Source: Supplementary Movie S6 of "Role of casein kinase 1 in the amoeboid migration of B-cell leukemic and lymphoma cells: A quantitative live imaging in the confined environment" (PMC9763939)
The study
The authors confine human B-cell leukemia and lymphoma cell lines under a layer of agarose, film them live, and track them automatically to measure their movement, with and without inhibitors, chemokines or surface coating.

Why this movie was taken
It belongs to the basic comparison of four cell lines and shows MINO cells, a line from mantle cell lymphoma, with the tracks produced by the software. No inhibitor or chemokine is mentioned for this movie. Grey is the transmitted-light image of the cells; blue is Hoechst 33342, which stains nuclei. Coloured lines are tracks of the nucleus centre made with the TrackMate plugin; what the line colours encode is not stated. Single panel, one frame every 10 s, 60 frames; the printed clock (minutes:seconds, although labelled "sec") runs from 00:00 to 09:50. Scale bar 20 µm.

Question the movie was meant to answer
How do confined MINO cells and their nuclei behave over about 10 min, and what do the resulting tracks look like?

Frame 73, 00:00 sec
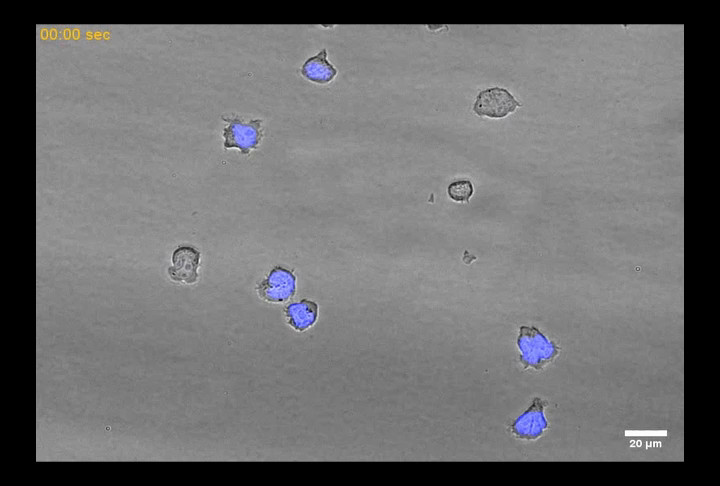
These are MINO cells, mantle cell lymphoma B cells, squeezed in the thin gap under agarose. In other confined leukocytes, amoeboid movement needs little adhesion: actin polymerisation or pressure-driven blebs extend the front, myosin II contracts the cortex, and friction with the surfaces turns cortical flow into movement. The nucleus, the largest and stiffest organelle, must be carried along and can deform. The opening title presents the film as an example of "migratory oscillation", so the question is whether untreated cells travel persistently or swing back and forth, with the Hoechst-stained nucleus as a proxy for cell position.

At the start the population is mixed in shape. In the stained cells the nucleus takes up roughly half to three quarters of the cell area, leaving little cytoplasm, as expected for lymphoid cells. Two cells, one at the top and one at the bottom, have a nucleus at the broad end and a tapered process at the other, which suggests polarity, though one frame cannot tell front from rear. Another extends ruffled, spiky protrusions on several sides, so it probably has no single dominant front yet. Two cells lie close together, and one has a notched nucleus facing its largest pocket of cytoplasm. Three whole cells show almost no Hoechst signal, perhaps from poor dye uptake or dye export, so it is unclear how well their nuclei can be followed. No tracks are drawn yet, so motility is still unknown.

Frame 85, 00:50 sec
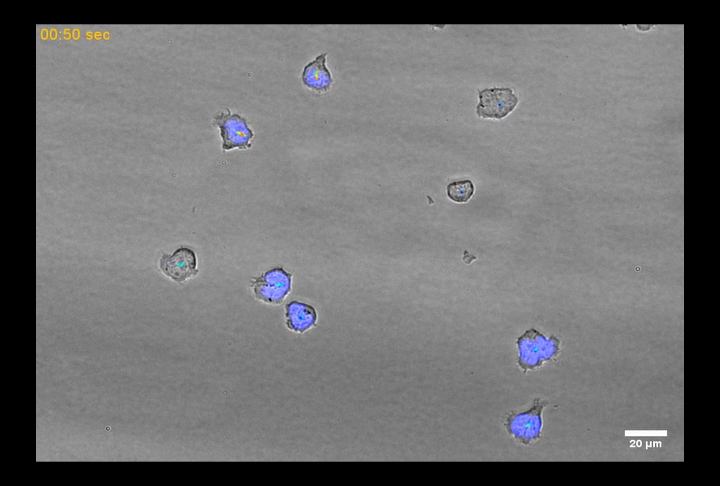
The cells are beginning to show which end leads, and most movement so far is slow. The spiky cell seems, for now, to have chosen a front: its ruffles persist on the upper-left side while the opposite margin retracts by a similar amount, and its nucleus follows by about 4 µm in 50 s. In the top and bottom cells the nucleus-filled body moves away from the tapered process, so that process is a trailing rear, similar to a leukocyte uropod, where myosin II contraction probably helps detach and pull in the tail. The notched cell of the pair shifts toward its cytoplasm-rich side, so cytoplasm leads and the nucleus follows; its neighbour barely moves.

The stained cell above the bottom one remains in place, yet its nucleus has become more deeply cleft and lobed, so shape change need not produce travel. The small and large unstained cells on the right also hardly move, whereas the unstained cell on the left pushes out a lobe and shifts its body about 2–3 µm toward it. These unstained cells do carry tracks, so the software follows something in them, perhaps a trace of dye too weak to see here.

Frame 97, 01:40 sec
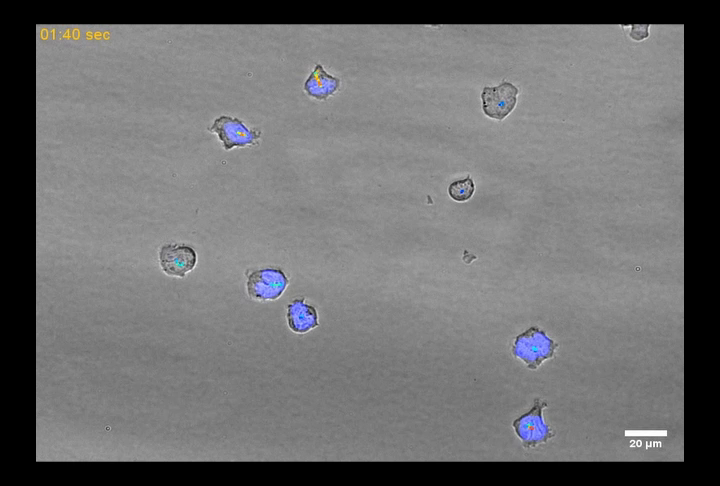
Polarity in these cells is turning out to be labile: one keeps its axis while others change theirs. The top cell continues away from its tail, whose tip advances about 5 µm while the front margin gains about 3 µm and widens. The cell therefore shortens, as expected if rear contraction, probably by myosin II, is pulling the uropod in and pushing cytoplasm forward.

The bottom cell turns. Its ruffled side retracts and the opposite margin spreads, mostly in the last 20 to 30 s, carrying the nucleus about 3 µm while the tail tip stays put, probably still anchored. The notched cell of the pair glides about 2.5 µm with cytoplasm leading, away from its static neighbour. The spiky cell loses its single front: it extends at both ends, its nucleus narrows, and travel almost stops at about 1 µm.

The lobed cell starts to shift, its nucleus going about 2 µm up and left, and its deep right-hand cleft fills out. The cleft was therefore reversible, consistent with changing cortical forces on an elastic nucleus.

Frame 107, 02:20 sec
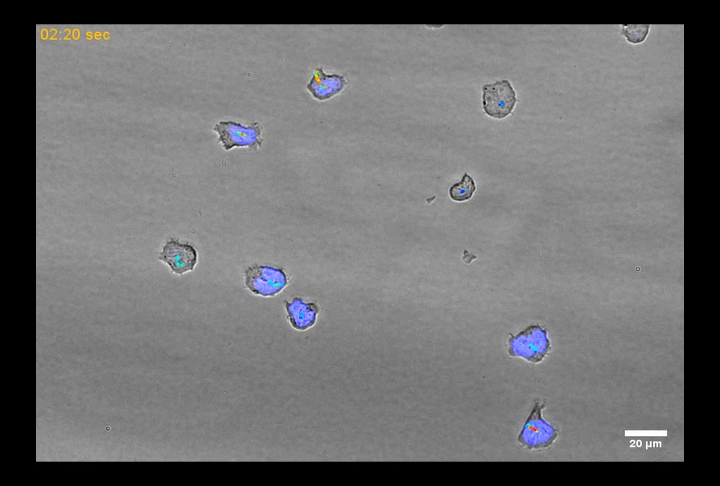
Polarity keeps being renegotiated, and nuclear displacement depends on whether retraction on one side is matched by advance on the other. The bottom cell does this best: its ruffled left margin withdraws about 3 µm early, the opposite side and base then fill out, and the nucleus moves about 3 µm. The tail tip stays put, so the neck behind the nucleus lengthens and smooths, suggesting a rear that is still anchored and under tension.

The top cell's tail shrinks to a stub while its right flank spreads, turning its path sideways by about 3 µm. The spiky cell's upper-left end pulls back and its nucleus drifts toward the opposite end, undoing most of its earlier advance.

The lobed cell keeps drifting up and left, about 2 µm more, as its lower protrusion retracts, its nucleus elongating and becoming indented again. Cortical contraction may be driving both. The small unstained cell's thin spike broadens into a lobe, with little body movement, so protrusion alone does not carry it forward.

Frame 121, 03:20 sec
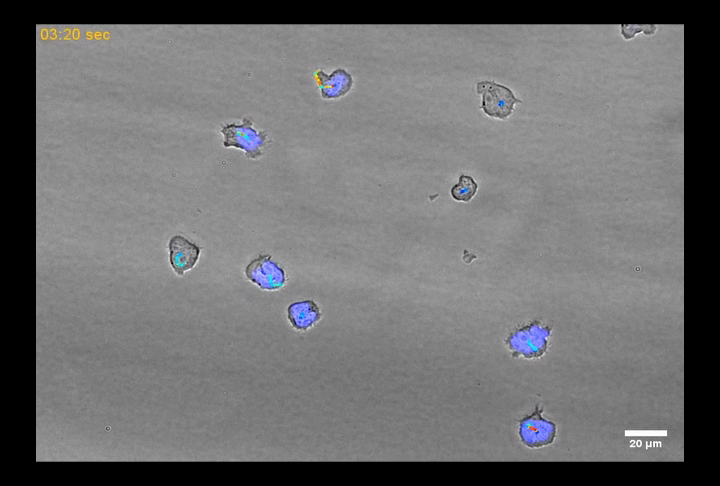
Polarity can fully reverse in these cells, and pulling in the rear does not guarantee travel. The spiky cell now treats its former front as its rear: the upper-left margin withdraws about 3 µm, the nucleus-filled end advances about 3 µm, and spikes fan out on both sides of it. Its nucleus passes its starting place, so the cell has swung from one side of it to the other. The nucleus now sits toward the leading side, with cytoplasm trailing, so it need not follow behind a cytoplasmic front.

The top cell is steadier, carrying its nucleus about 4 µm to the right while a small cytoplasmic lobe lags behind. The bottom cell's thick neck drains into the body, leaving a thin remnant, yet its nucleus hardly moves. Its rear probably contracted without matching protrusion at the front, so the cell rounded up.

The notched cell turns, extending a new ruffle upward and moving its nucleus about 3 µm further from its rounding neighbour. The large unstained cell pushes out a blunt lobe and an opposing spike without net movement, perhaps because these protrusions compete.

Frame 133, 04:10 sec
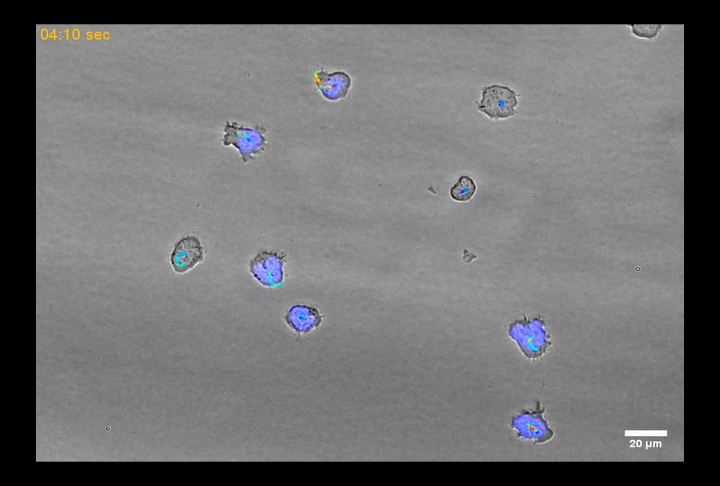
Turning and reversal still cancel much of the nuclear travel. The bottom cell now moves back toward its former rear: its left margin pushes out short spikes, the nucleus goes about 3–4 µm up and left, and a cytoplasmic lobe is left on the opposite side. The thin process survives on the advancing side, so it no longer marks the rear and may be only an old attachment.

The notched cell holds its new upward course. Its left cytoplasmic pocket withdraws, ruffles persist above, and the nucleus follows by about 2–3 µm, elongating with its cleft toward the new front. The lobed cell's nucleus is remoulded from a broad to a heart-like shape, yet shifts only about 2 µm, again probably through uneven cortical squeezing.

The top cell stalls and rounds slightly, its nucleus slipping back. The large unstained cell resorbs both its lobe and its spike, mostly around 04:00, consistent with protrusions that never became a dominant front.

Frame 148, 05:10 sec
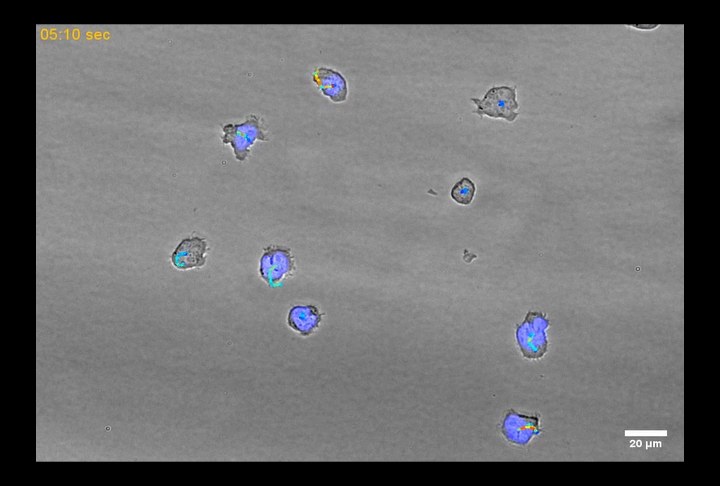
Displacement now comes mainly from the two cells whose fronts have lasted, while cells with several protrusions stay put. The bottom cell keeps its reversed polarity. Its left margin advances about 5 µm, the nucleus follows by about 6 µm with little cytoplasm ahead, and the old process collapses into a cytoplasmic corner left behind, as if finally released and reabsorbed. The notched cell bends its course to the upper right: its left margin withdraws about 4 µm, ruffles fan out opposite, and the nucleus follows about 4 µm, its cleft still facing upward.

The lobed cell retracts its left flank about 3 µm while its base holds. Its nucleus narrows and a lobe rounds off at the upper end, where a cytoplasmic cap grows late in the interval. Flank contraction is probably squeezing the nucleus.

The spiky cell spreads into three competing arms and its nucleus slips back about 3 µm, close to where it began. The large unstained cell sends out opposing points around a stationary body, supporting the competition idea.

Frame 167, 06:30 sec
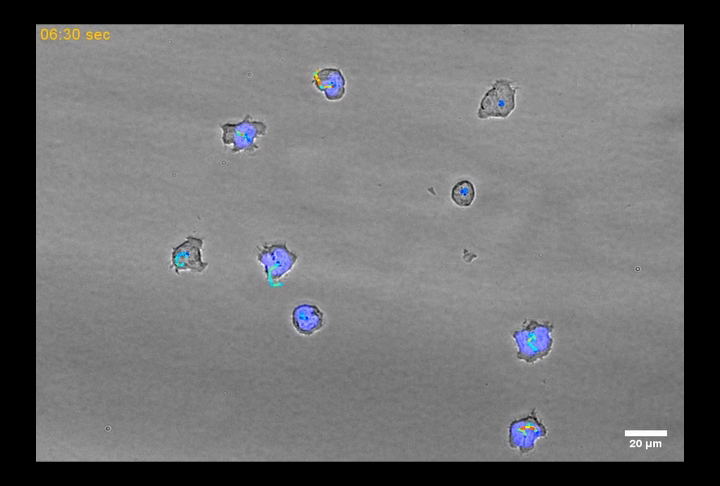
Fronts that had seemed established are now withdrawn, while most cells keep nearly the same area, so polarity is changing ends rather than the cells shrinking. The bottom cell reverses once more: its left margin withdraws about 4 µm, the base and opposite side refill, and its nucleus returns about 4 µm to the right and down, close to its own track. Such back-and-forth travel adds path length but little net distance.

The lobed cell's upper cap narrows to a stub by about 05:50 and persists as a ragged remnant, while its nucleus changes from tall and narrow to broad and drops about 3 µm, giving back part of its upward drift. Relief of the lateral squeeze probably let the elastic nucleus spread into the space. The notched cell slows to about 2 µm as its front splits into two ruffled corners, and its neighbour loses its spikes and rounds up.

The spiky cell withdraws its lower arm early, then holds side arms around an almost stationary nucleus. The large unstained cell, by contrast, resorbs its left spike and extends upward, gaining a broad end and a tapered end; this could be new polarity, but its centre has hardly moved.

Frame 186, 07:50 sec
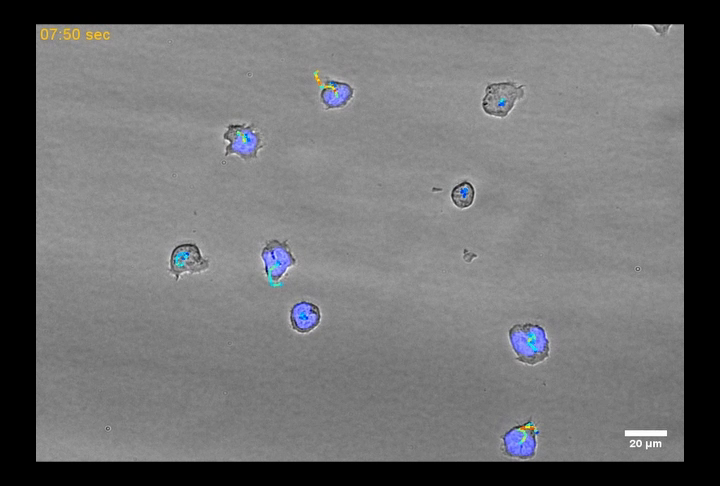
The top and bottom cells now travel with the nucleus near the leading margin and cytoplasm behind. The top cell resumes movement, its nucleus going about 5 µm down and right. A pointed front forms beyond the nucleus around 07:10, then rounds off as the left cytoplasmic pocket shrinks, probably because rear contraction helps push the nucleus into the advancing end. The bottom cell changes course again: after 06:50 its nucleus moves about 5 µm down and left, loses its notch and leaves a ruffled cytoplasmic cap behind.

The spiky cell lets its nucleus slide about 4 µm downward, mostly between 06:40 and 07:40, while cytoplasm stays on the upper left; the side arms are drawn in late, so here the nucleus moves more than the cell outline does.

Elsewhere protrusions are pulled in with little travel. The lobed cell absorbs its spiky upper corners and then the last knob of its cap, becoming smooth by about 07:50, and its nucleus drifts about 2 µm. The notched cell withdraws its left corner and its nucleus narrows without advancing. The unstained cell to its left thins its upper ruffle to a knob, then resorbs it. The large unstained cell retracts its tapered end and extends a corner opposite, shifting its centre less than 2 µm, so the suspected polarity has not become migration.

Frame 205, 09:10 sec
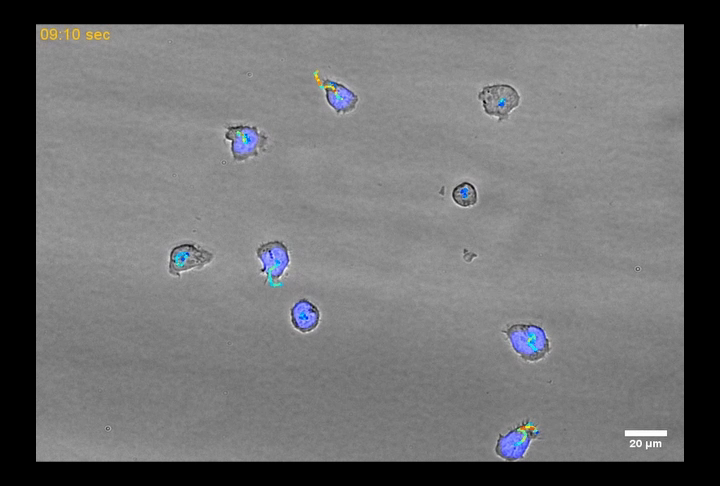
The top and bottom cells hold their direction for a second interval and now look polarised, with a broad, nucleus-filled front and a tapered rear. The bottom cell moves its nucleus about 3 µm, mainly leftward along the field edge that its lower margin now meets, and the nucleus elongates along a down-left axis while a spiky cytoplasmic rear lags behind, probably still held by adhesions or retraction fibres. The top cell stays rounded until about 08:40, then sprouts small spikes at its lower right, narrows at the back and carries its nucleus about 2–3 µm. Rear and flank contraction probably squeezes the nucleus forward in both, though traction from the front could also stretch it.

The notched cell shifts its outline back to the left: its right flank withdraws about 2–3 µm and its left margin advances about 2 µm, while its nucleus bends into a kidney shape and moves only about 1 µm. The spiky cell puts out lower spikes, then resorbs them around a still nucleus. The lobed cell extends a left point as its base retracts, and the left unstained cell lengthens its right end, both without clear body travel.

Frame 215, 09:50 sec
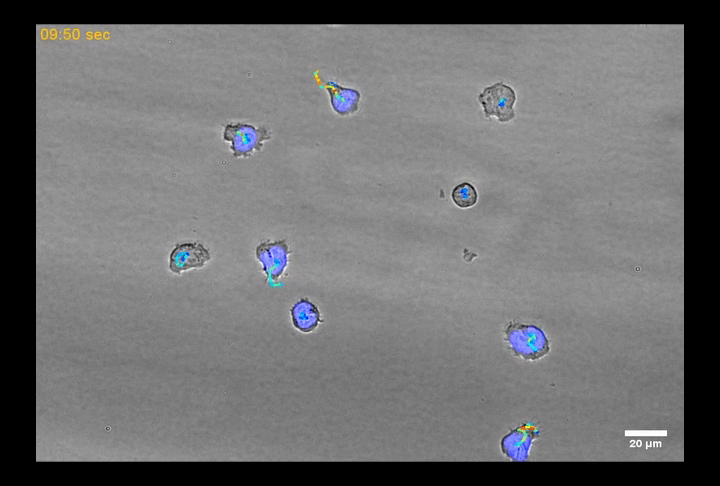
The top cell is the only one still gaining clear ground. Its flanks, tapered since about 09:10, pinch inward behind the nucleus from about 09:30, drawing the rear into a neck while the front rounds off and the nucleus advances about 2 µm, probably pushed by myosin II squeezing the back. The bottom cell loses its left margin by about 3 µm and seems to turn back to the right and downward, but the field edge now cuts it off, so its nuclear position is less certain.

The notched cell narrows at its base and spreads two upper corners with little nuclear movement. The spiky cell's lower margin frays into spikes around a still nucleus, and the lobed and left unstained cells pull back their points. The large unstained cell pushes out a new lobe at its lower margin, again without moving its body.

Over ten minutes, the nuclei show one fairly directed path with about 19 µm of net displacement (top cell), a hooked path with about 12 µm (notched cell), a folded path (bottom cell) and compact, looping tracks elsewhere. Confined MINO cells thus remodel constantly, but in this field the cells that end far from their start are those whose polarity lasts.

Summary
Confined MINO cells remodel their margins constantly, but travel only when protrusion at one end is matched by retraction at the other. Myosin II contraction probably drives retraction; no molecular marker shows it here. From 00:50 the top cell moves away from its tail, reabsorbs it by 02:20, turns right, stalls from about 03:30 to 06:30, then continues down and right. By 09:50 it has a nucleus-filled front and a narrow rear. The notched cell moves left until about 02:20, then upward and to the upper right, and slows after 05:10. The bottom cell reverses its left-right travel near 01:00, 02:30, 05:20, 06:30 and 09:10, drifting down toward the field edge. The spiky cell swings about 4 µm to the upper left by 01:00, past its starting place to the other side by 04:10, and back by 05:10; its nucleus slides down about 4 µm before 07:50, and it ends about 2 µm from its start. The lobed cell drifts about 7 µm up and left by 05:00, gives part of it back, and its nucleus goes from cleft to compact to heart-shaped to broad. The two unstained cells on the right protrude and retract almost in place, while the left one shifts up to about 6 µm on a curved course. Persistence of polarity, more than activity of the margin, separates travellers from stationary cells: the bottom cell covers at least as much path as the top cell but ends about 13 µm from its start against 19 µm.

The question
The movie answers this partly. The title calls it an example of migratory oscillation, and several cells do swing back and forth, clearest in the bottom and spiky cells, with irregular turns about 1 to 3 min apart. Over about 10 min the nuclei shift, elongate, notch and round up again, while most cells stay local. By 09:50 the top cell's nucleus is about 19 µm from its start (roughly 2 µm/min net), on a bent but fairly directed track. The notched cell has a hooked track with about 12 µm of net displacement. The bottom cell has a folded track and similar net displacement, less certain because the field edge cuts it off. The other tracks are compact. The frames at 00:50, 04:10, 05:10, 07:50 and 09:50 show this best. Few cells, one field and undefined line colours prevent a population estimate, and mechanism is untested.

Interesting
1. The swings may come from one end after another winning a competition between protrusions. In T cells, loss of microtubules raises RhoA activity and gives frequent turning that ROCK inhibition corrects (PMC2808253), and in dendritic cells microtubules help retract losing protrusions (PMC7265309). Ten minutes hold only a few turns, so a true period cannot be claimed. Longer films with RhoA and microtubule reporters, with and without a ROCK inhibitor, would test this.

2. The nucleus often sits near the leading end, with cytoplasm trailing (top cell at 07:50 and 09:50). A forward nucleus is usual in fast amoeboid leukocytes (PMC12307229). Rear contraction may push it forward, or the nucleus may simply fill these small cells. The position is clear; the cause is uncertain. Imaging myosin II and actin, with blebbistatin and lamin A/C changes, would test this.

3. The lobed cell's nucleus changes shape repeatedly, more than its slow drift would require (02:20, 04:10, 07:50). Cortical forces may deform a soft nucleus, although rotation or tilt could alter its projection. I am confident of the outline change and unsure of the force. Three-dimensional imaging with lamin and myosin labels, while varying gap height, would separate these.

4. Three tracked cells show at most a trace of Hoechst signal yet keep remodelling, so they are probably alive, and all have compact tracks. Poor uptake or dye efflux, for example by ABCG2 (PMC5381900), could explain this; a link to low motility is weak with three cells. An ABCG2 inhibitor, a viability dye and a second nuclear label would test it, and would show whether their tracks follow true nuclear centres.

